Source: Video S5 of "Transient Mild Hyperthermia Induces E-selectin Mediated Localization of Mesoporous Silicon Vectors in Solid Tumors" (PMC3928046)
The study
The authors warm human breast tumors grown in the mammary fat pad of athymic nude mice to about 42°C for 20 min, using a near-infrared laser and gold nanorods, and ask how this mild heating affects blood flow, vessel-wall adhesion and the arrival of injected silicon drug-carrier particles.

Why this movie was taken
It illustrates how blood flow was measured by intravital confocal microscopy of a surgically exposed tumor in an anaesthetised mouse. Green is 70 kDa FITC-dextran injected into the blood, outlining the vessels. About 3–5% of the mouse's own red blood cells were labelled with a far-red lipophilic dye and reinjected; the coloured spots are objects that the tracking software (NIS Elements) picked out as cells. Their colours are artificial, to tell objects apart, and report no biology. Single panel. The methods give 30 frames per second for these recordings; playback speed is not stated. No clock or scale bar. The tumor is probably SUM159; whether it was heated, and how long before, is not stated.

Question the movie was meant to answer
How do individual labelled red blood cells move through vessels of different sizes in the tumor, and can they be followed from frame to frame to measure speed and shear rate?

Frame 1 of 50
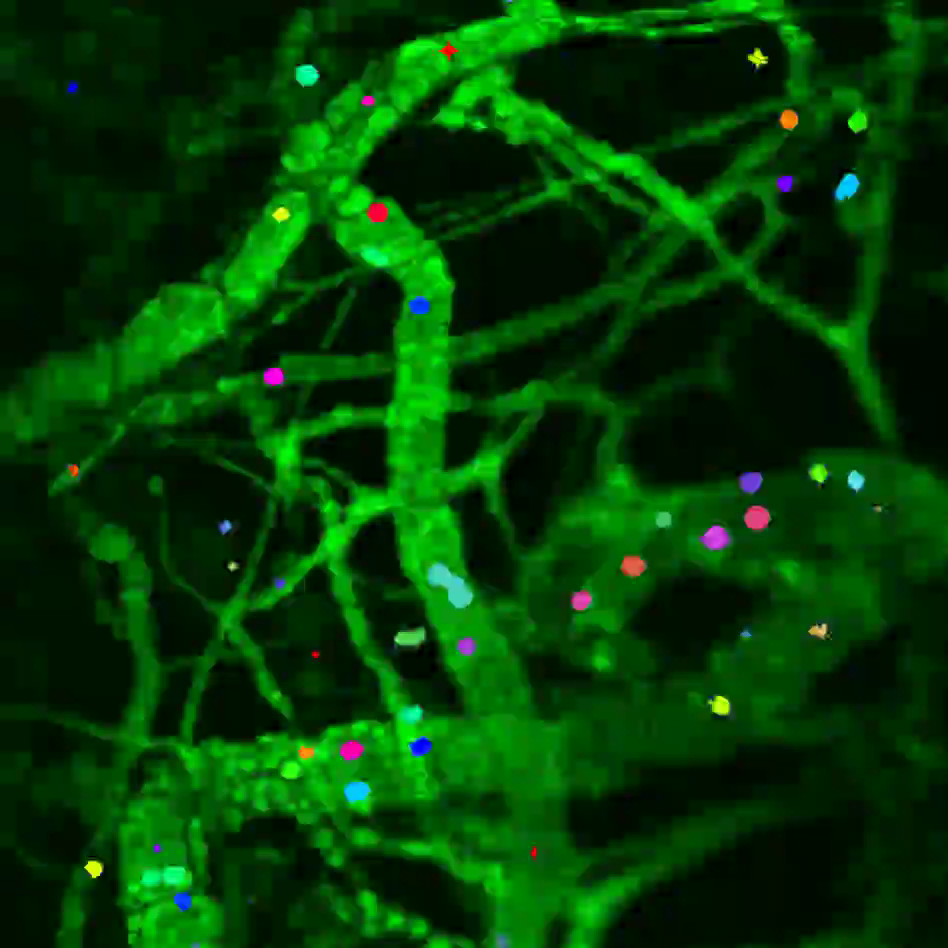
Blood is filling a network of tumor vessels, wide and unevenly calibred trunks with thin capillary-like branches that either join them or pass over and under them. The 70 kDa dextran travels in the plasma and appears largely retained by the endothelium at this moment, since the tissue between vessels stays dark. The mottled texture inside the larger trunks probably reflects unlabelled red cells, which exclude dextran, though image processing could contribute.

Pressure differences drive this flow. In vessels generally, blood moves fastest near the centre and slows toward the wall; speed and diameter together set the shear the endothelium feels, which influences whether circulating particles can reach the wall and adhere. Tumor networks are often irregular, so neighbouring vessels can carry very different flows. The few labelled red cells act as tracers of those differences.

Here, tracked objects lie along the central trunk, in the wide vessel it meets below, and in a broad, dim vascular region beside it, where the dextran signal may be weak because the vessels lie out of focus. Fewer lie in the thin branches. Some sit over dark tissue, so they may be cells in poorly outlined vessels or false detections. The dextran shows that plasma has reached these vessels, but one frame cannot reveal current speed, direction or stalled flow.

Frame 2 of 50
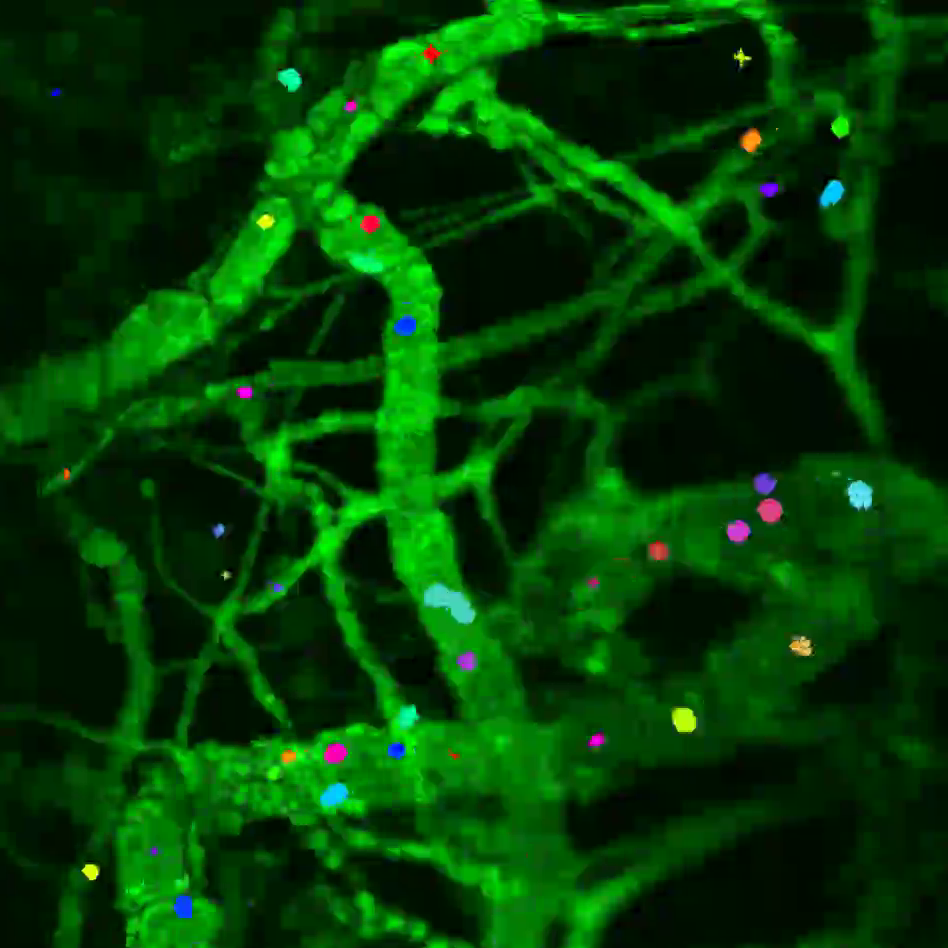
Blood is moving through this network, and neighbouring vessels carry it in different directions. The whole tissue also shifts, with the upper vessels displaced sideways more than the lower ones, probably from breathing or heartbeat, so flow must be judged against the vessel walls. On that basis, labelled red cells in the central trunk travel down toward the wide vessel, whose cells move away from the junction toward its left end. In the broad dim region, cells in the upper arm run rightward while those in the lower arm run back toward the trunk junction, so opposed streams lie close together, perhaps as two limbs of a loop.

At least one cell advances along a thin diagonal branch, so narrow vessels can be perfused too. Many objects, including those in the upper-left trunk, move only with the tissue. They may be cells held at the wall or in stagnant blood, or false detections; one interval cannot separate these. Without a scale, absolute speed and shear remain unknown.

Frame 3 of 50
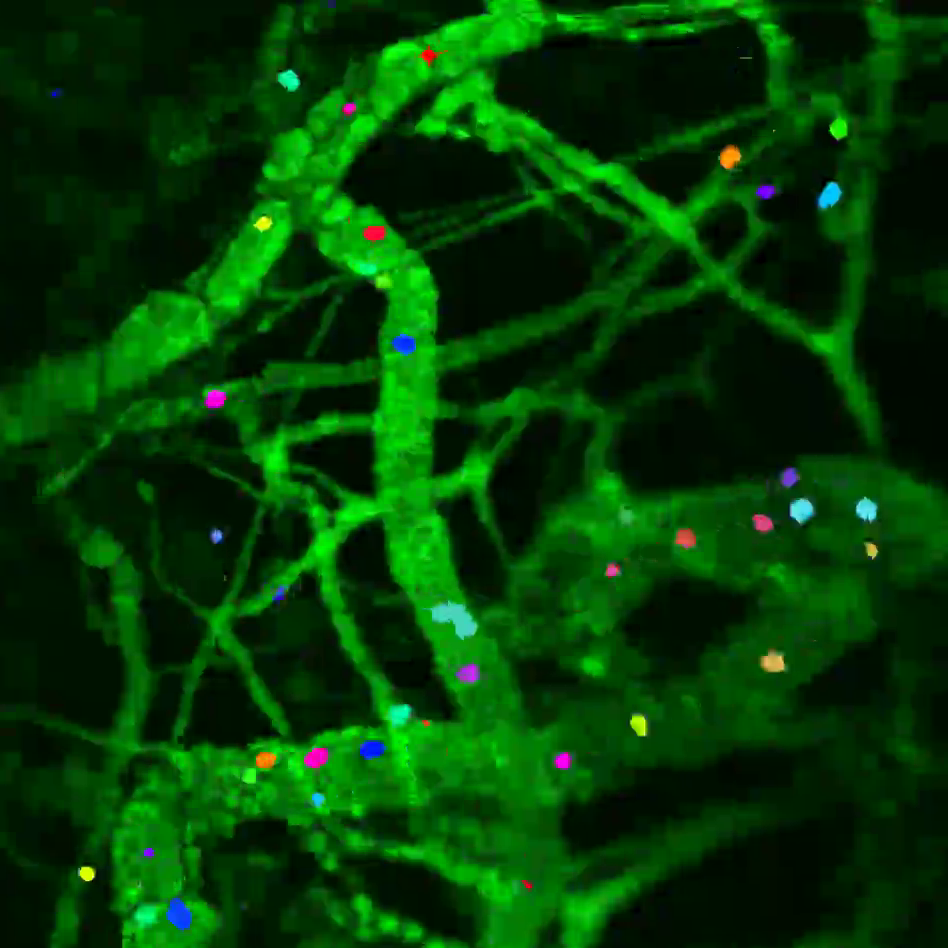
Blood keeps the same directions as before, so these streams look like sustained flow rather than tissue jitter, and their speeds differ greatly between vessels. Labelled cells in the central trunk advance modestly. Those in the lower arm of the dim region cover roughly twice as much distance or more, and cells leaving the junction leftward are mostly intermediate. At the far end of the upper arm, one cell shifts downward, consistent with blood turning into the lower arm and supporting the loop.

Calibre alone does not set speed: cells in two thin branches travel farther than those in the central trunk. Local pressure drop and downstream resistance probably matter too. Shear still requires each vessel's diameter.

Objects in the upper-left trunk again shift only with the tissue, so flow there remains unproven. Tracking is also imperfect: in the upper arm, where neighbours all run rightward, one cell's label appears to pass to the cell behind it, which would falsely suggest reversal.

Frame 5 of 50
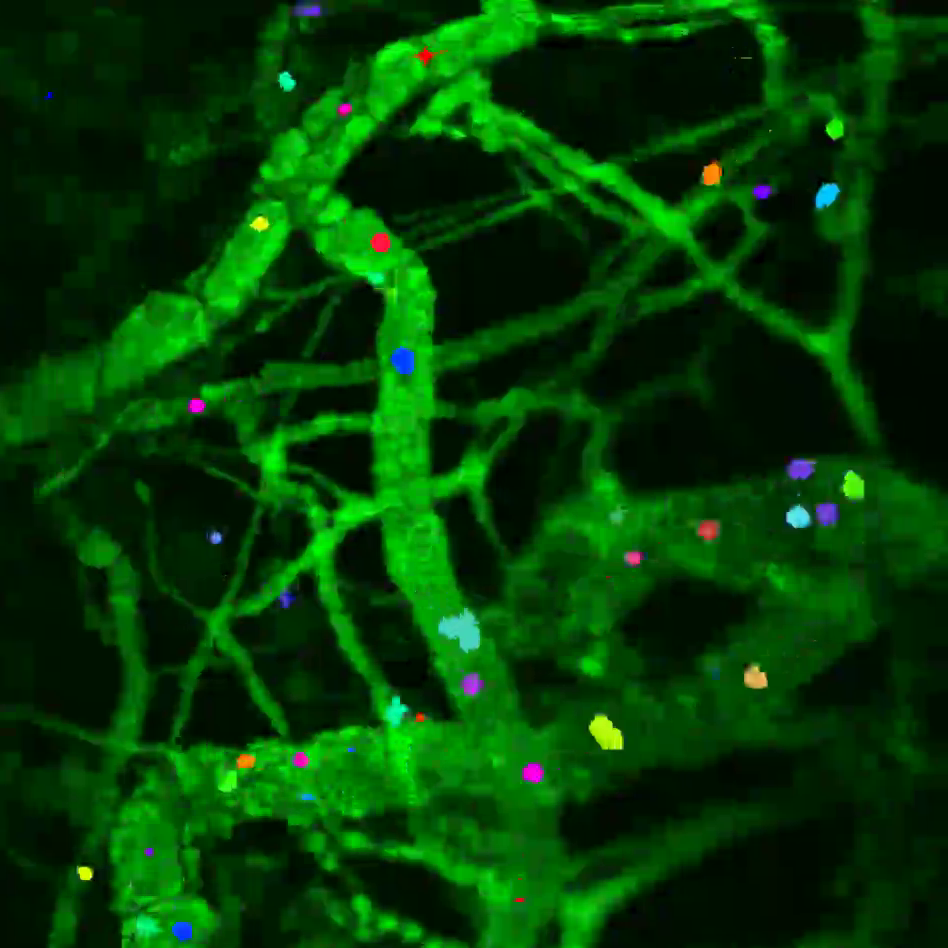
Blood holds the same directed streams, and part of the route can now be followed: a labelled red cell from the lower arm of the dim region reaches the foot of the central trunk, still heading left toward the wide vessel, while cells in the trunk descend toward the same place. Whether the two streams merge there or overlap at different depths is not yet shown. Another cell, just past the wide vessel's left end, moves downward, so blood from the wide vessel probably turns into the descending limb. Frame 4 repeats frame 3, so the displacements represent one step and the blood did not pause.

Cells in the lower arm cover about twice the distance of those in the central trunk or more, and cells in the wide vessel are mostly intermediate. One cell continues down a thin diagonal branch at a pace rivalling the larger streams.

Objects in the upper-left trunk again move only with its walls, making freely flowing cells there unlikely. In the upper arm, labels apparently swap again among rightward-moving neighbours, so automated tracks there could understate speed.

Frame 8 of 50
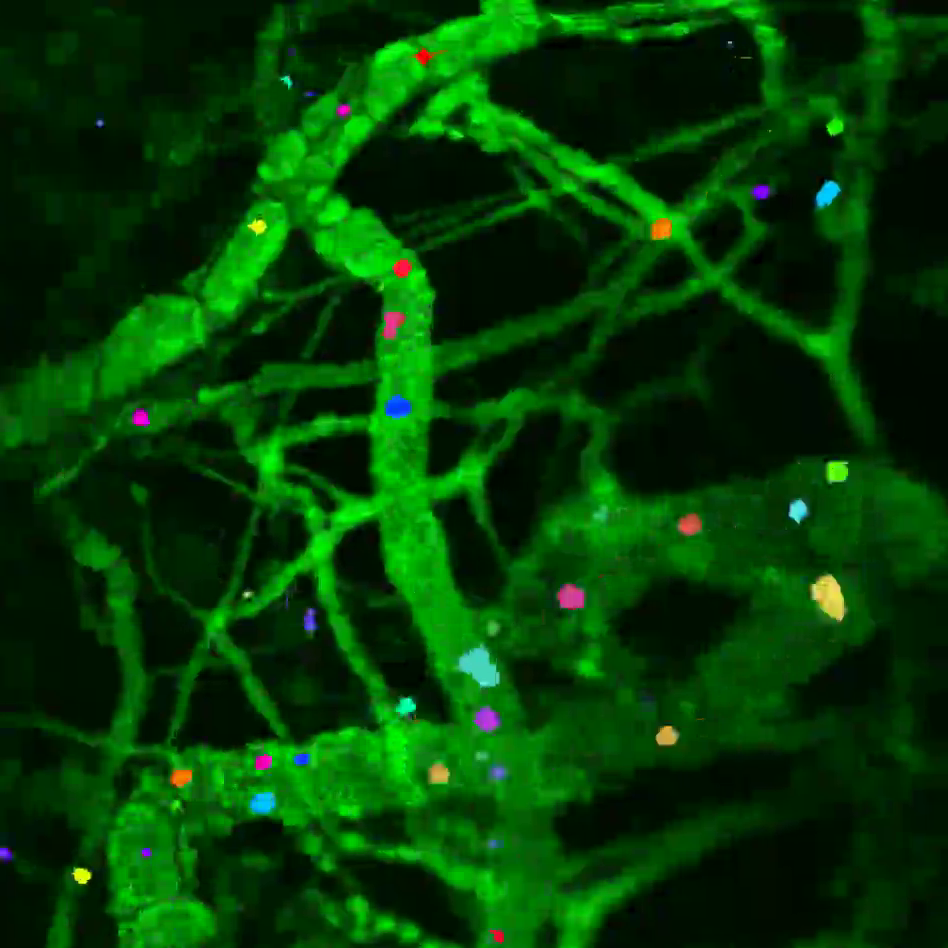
Blood rounds the loop in the dim region: one labelled red cell runs rightward along the upper arm, turns at its far end and heads back down into the lower arm, which confirms the inferred connection. Cells in mid-arm cover about twice the distance of one along the upper margin, as expected if drag slows blood near the wall, though a different depth could also explain it. Lower-arm cells pass the trunk's foot at well over twice trunk speed, and the leading one slows only farther along the wide vessel, where width, depth or flow may change.

Thin branches stay perfused, with two cells advancing steadily at or above trunk speed. Another drifts over dark tissue, probably in a poorly outlined vessel.

Objects in the upper-left trunk stay still while a cell moves steadily round the neighbouring bend into the central trunk, so brisk flow in that trunk does not require brisk flow in its neighbour. The still objects may be adherent cells, cells in stagnant blood or false detections. Upper-arm labels pass back to following cells, creating apparent halts or reversals despite continuous rightward flow.

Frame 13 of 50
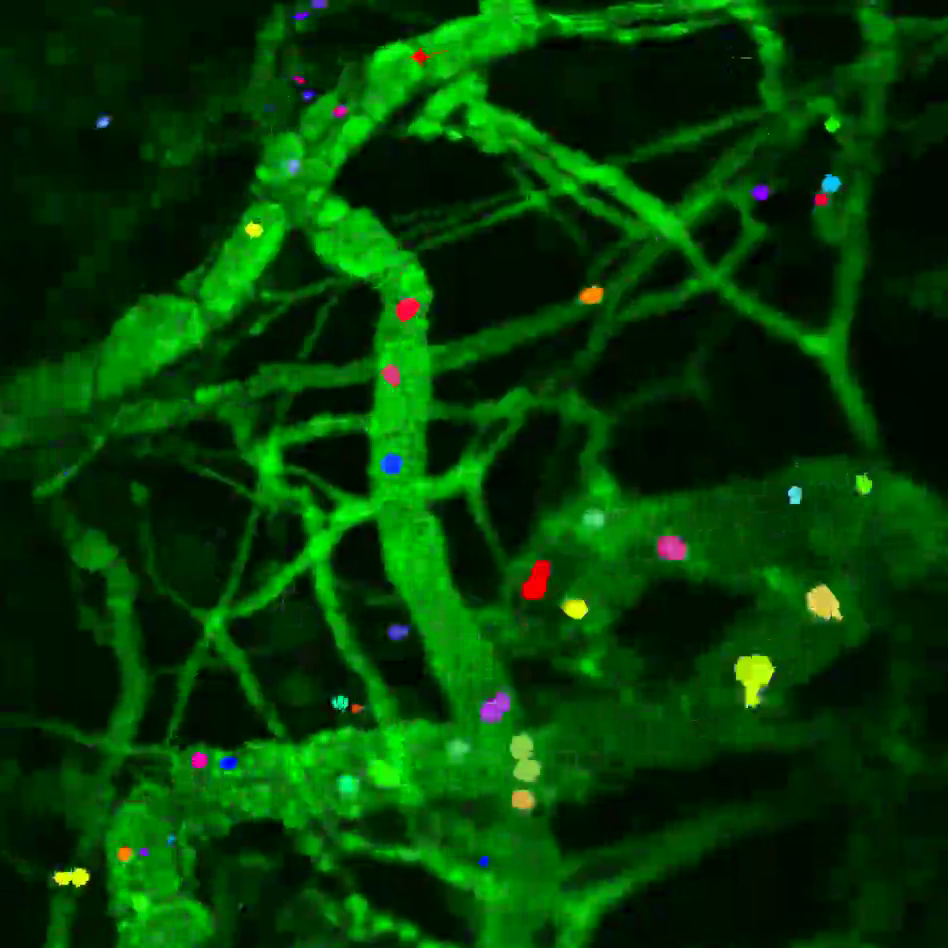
Blood from the trunk and the loop now reaches the same place and appears to take separate exits. Over the four real steps here (frame 9 repeats frame 8), the leading labelled red cell of the central trunk, followed through its label changes, continues down past the wide vessel toward the vessel below and speeds up, while lower-arm cells run left across its path into the wide vessel. Such crossing suggests vessels overlapping at different depths rather than a true junction. To the left of the descending cell, another creeps upward, so an opposed stream runs close by.

Two inferred turns are traced with single cells. One rounds the bend at the wide vessel's left end into the descending limb, passing an object that stays fixed, probably an arrested cell or a false detection. Another rounds the far end of the loop and gains speed into the lower arm.

Cells in mid upper arm travel over three times as far as one along its outer margin, strengthening the case for wall drag, although depth may contribute. At a thin-branch crossing, one cell takes the downward-left path at about twice central-trunk speed. The upper arm's source remains unclear: cells emerge beside the trunk, while a detection on its other side moves toward them, so a deeper vessel may pass beneath.

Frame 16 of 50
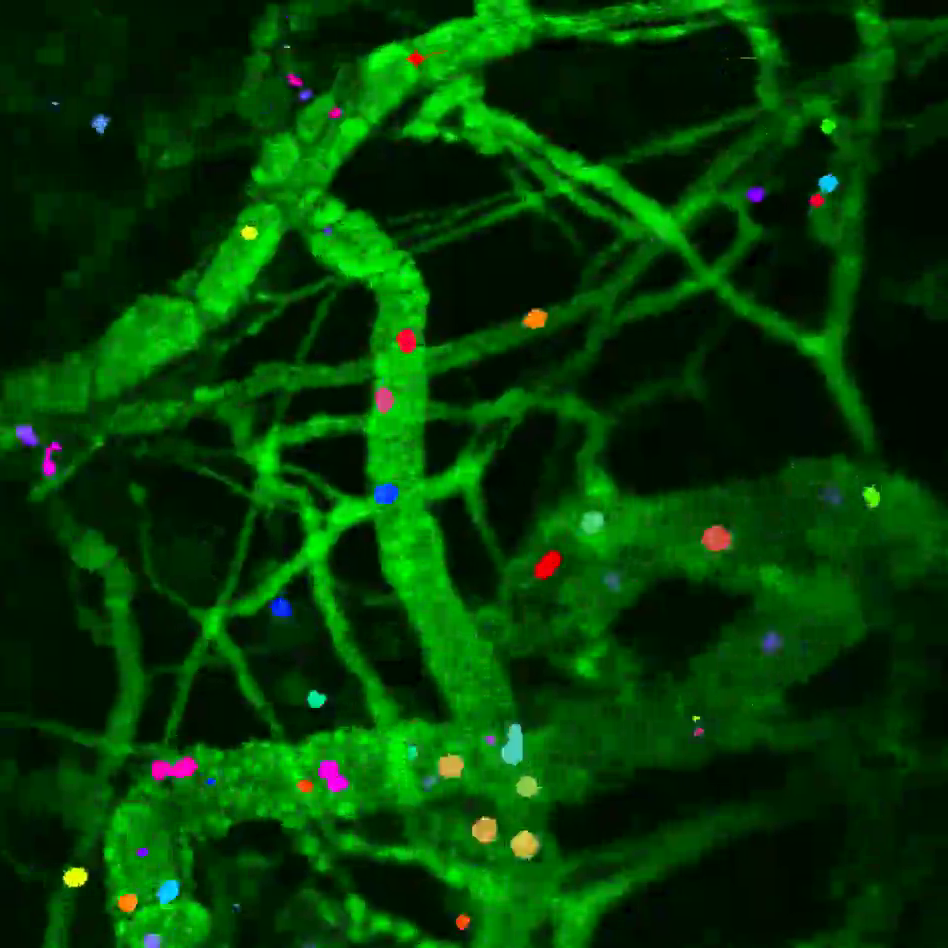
Blood from the central trunk and from the loop crosses at the apparent junction rather than visibly joining. Over the two real steps here (frame 14 repeats frame 13), labelled red cells from the trunk move down through the level of the wide vessel, the first already in the vessel below, while a lower-arm cell runs left through the same place into the wide vessel, faster than they do. Steady streams in one flat lumen would not cross like this, so the vessels probably overlap at different depths and the vessel below drains the trunk. To its left, one cell moves up, so a stream in the opposite direction also lies close by.

In the upper part of the trunk, a cell nearer the left wall covers only about 80% of the distance of the more central cell behind it, a first sign of wall drag here.

A cell at the fork above the trunk disappears as one appears in the bend and moves toward the trunk. Earlier detections trail back from that fork into the dim vessel beyond the upper-left trunk, so the central trunk may be supplied from there; the long first jump leaves identity uncertain.

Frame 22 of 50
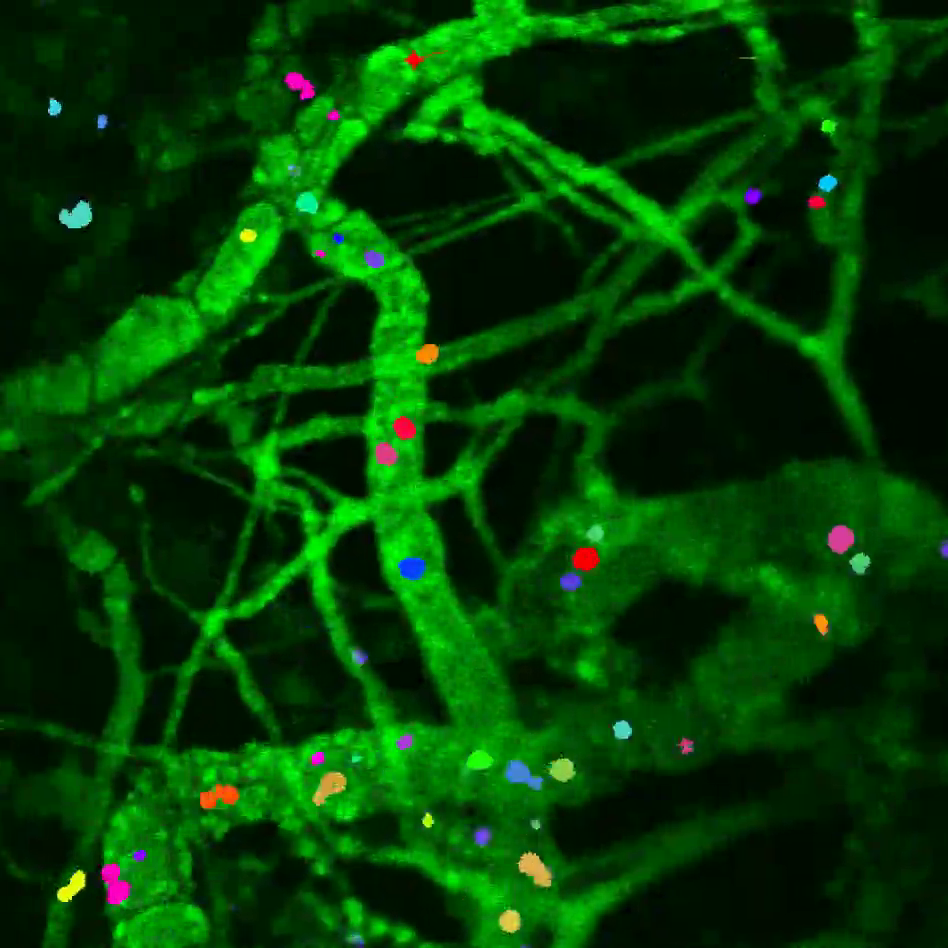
Blood in the central trunk is sheared across its width. Over what look like five real steps (frame 19 appears to repeat frame 18), the labelled red cell nearer the left wall covers only about 60% of the distance of the more central cell behind it, which closes about half the gap. Wall drag is the likely cause, though depth could contribute.

Another cell crosses the bend steadily into this trunk with a second trailing it, so blood enters there despite still objects nearby. In the thin branch, one cell still outpaces the trunk as it reaches the trunk's edge.

A cell emerges beside the trunk and slows on entering the upper arm, consistent with a side branch or a vessel crossing beneath. Lower-arm cells pass the trunk's foot leftward at about 30 to 40% of the arm's width per step with little loss of speed, while the two following trunk cells descend through the same place into the outlet below. That repeats the crossing seen before and again favours overlap in depth. Left of the outlet, other cells rise. Labels pass backward between lower-arm cells, so automated tracks would falsely report reversal.

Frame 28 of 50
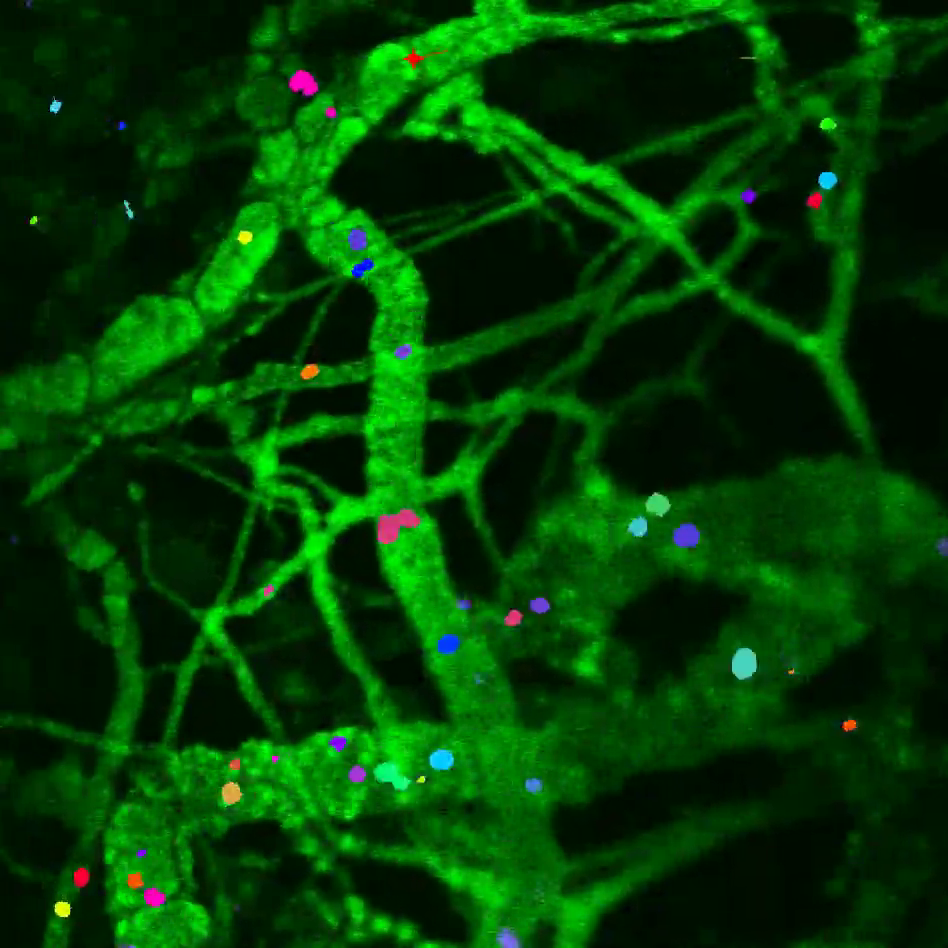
Not every apparent branch here is connected: the labelled red cell at the central trunk's edge crosses the whole trunk sideways at steady speed and continues along the thin vessel beyond, never swept downstream. That vessel therefore passes over or under the trunk. The cell still moves faster than trunk cells.

In the trunk, the rear cell keeps gaining on the one nearer the wall, though the slower cell now covers about 80% of its distance. Two cells entering through the bend travel at different rates, and a third creeps along its inner side.

Entering the upper arm, the last of three cells speeds up and overtakes both others, which follow the outer margin. Wall drag or depth could explain this; their labels switch as they pass. More cells emerge beside the trunk, and brief detections on its far side, moving toward it, fit but do not prove a feeder beneath it. Below the junction, the outlet keeps draining.

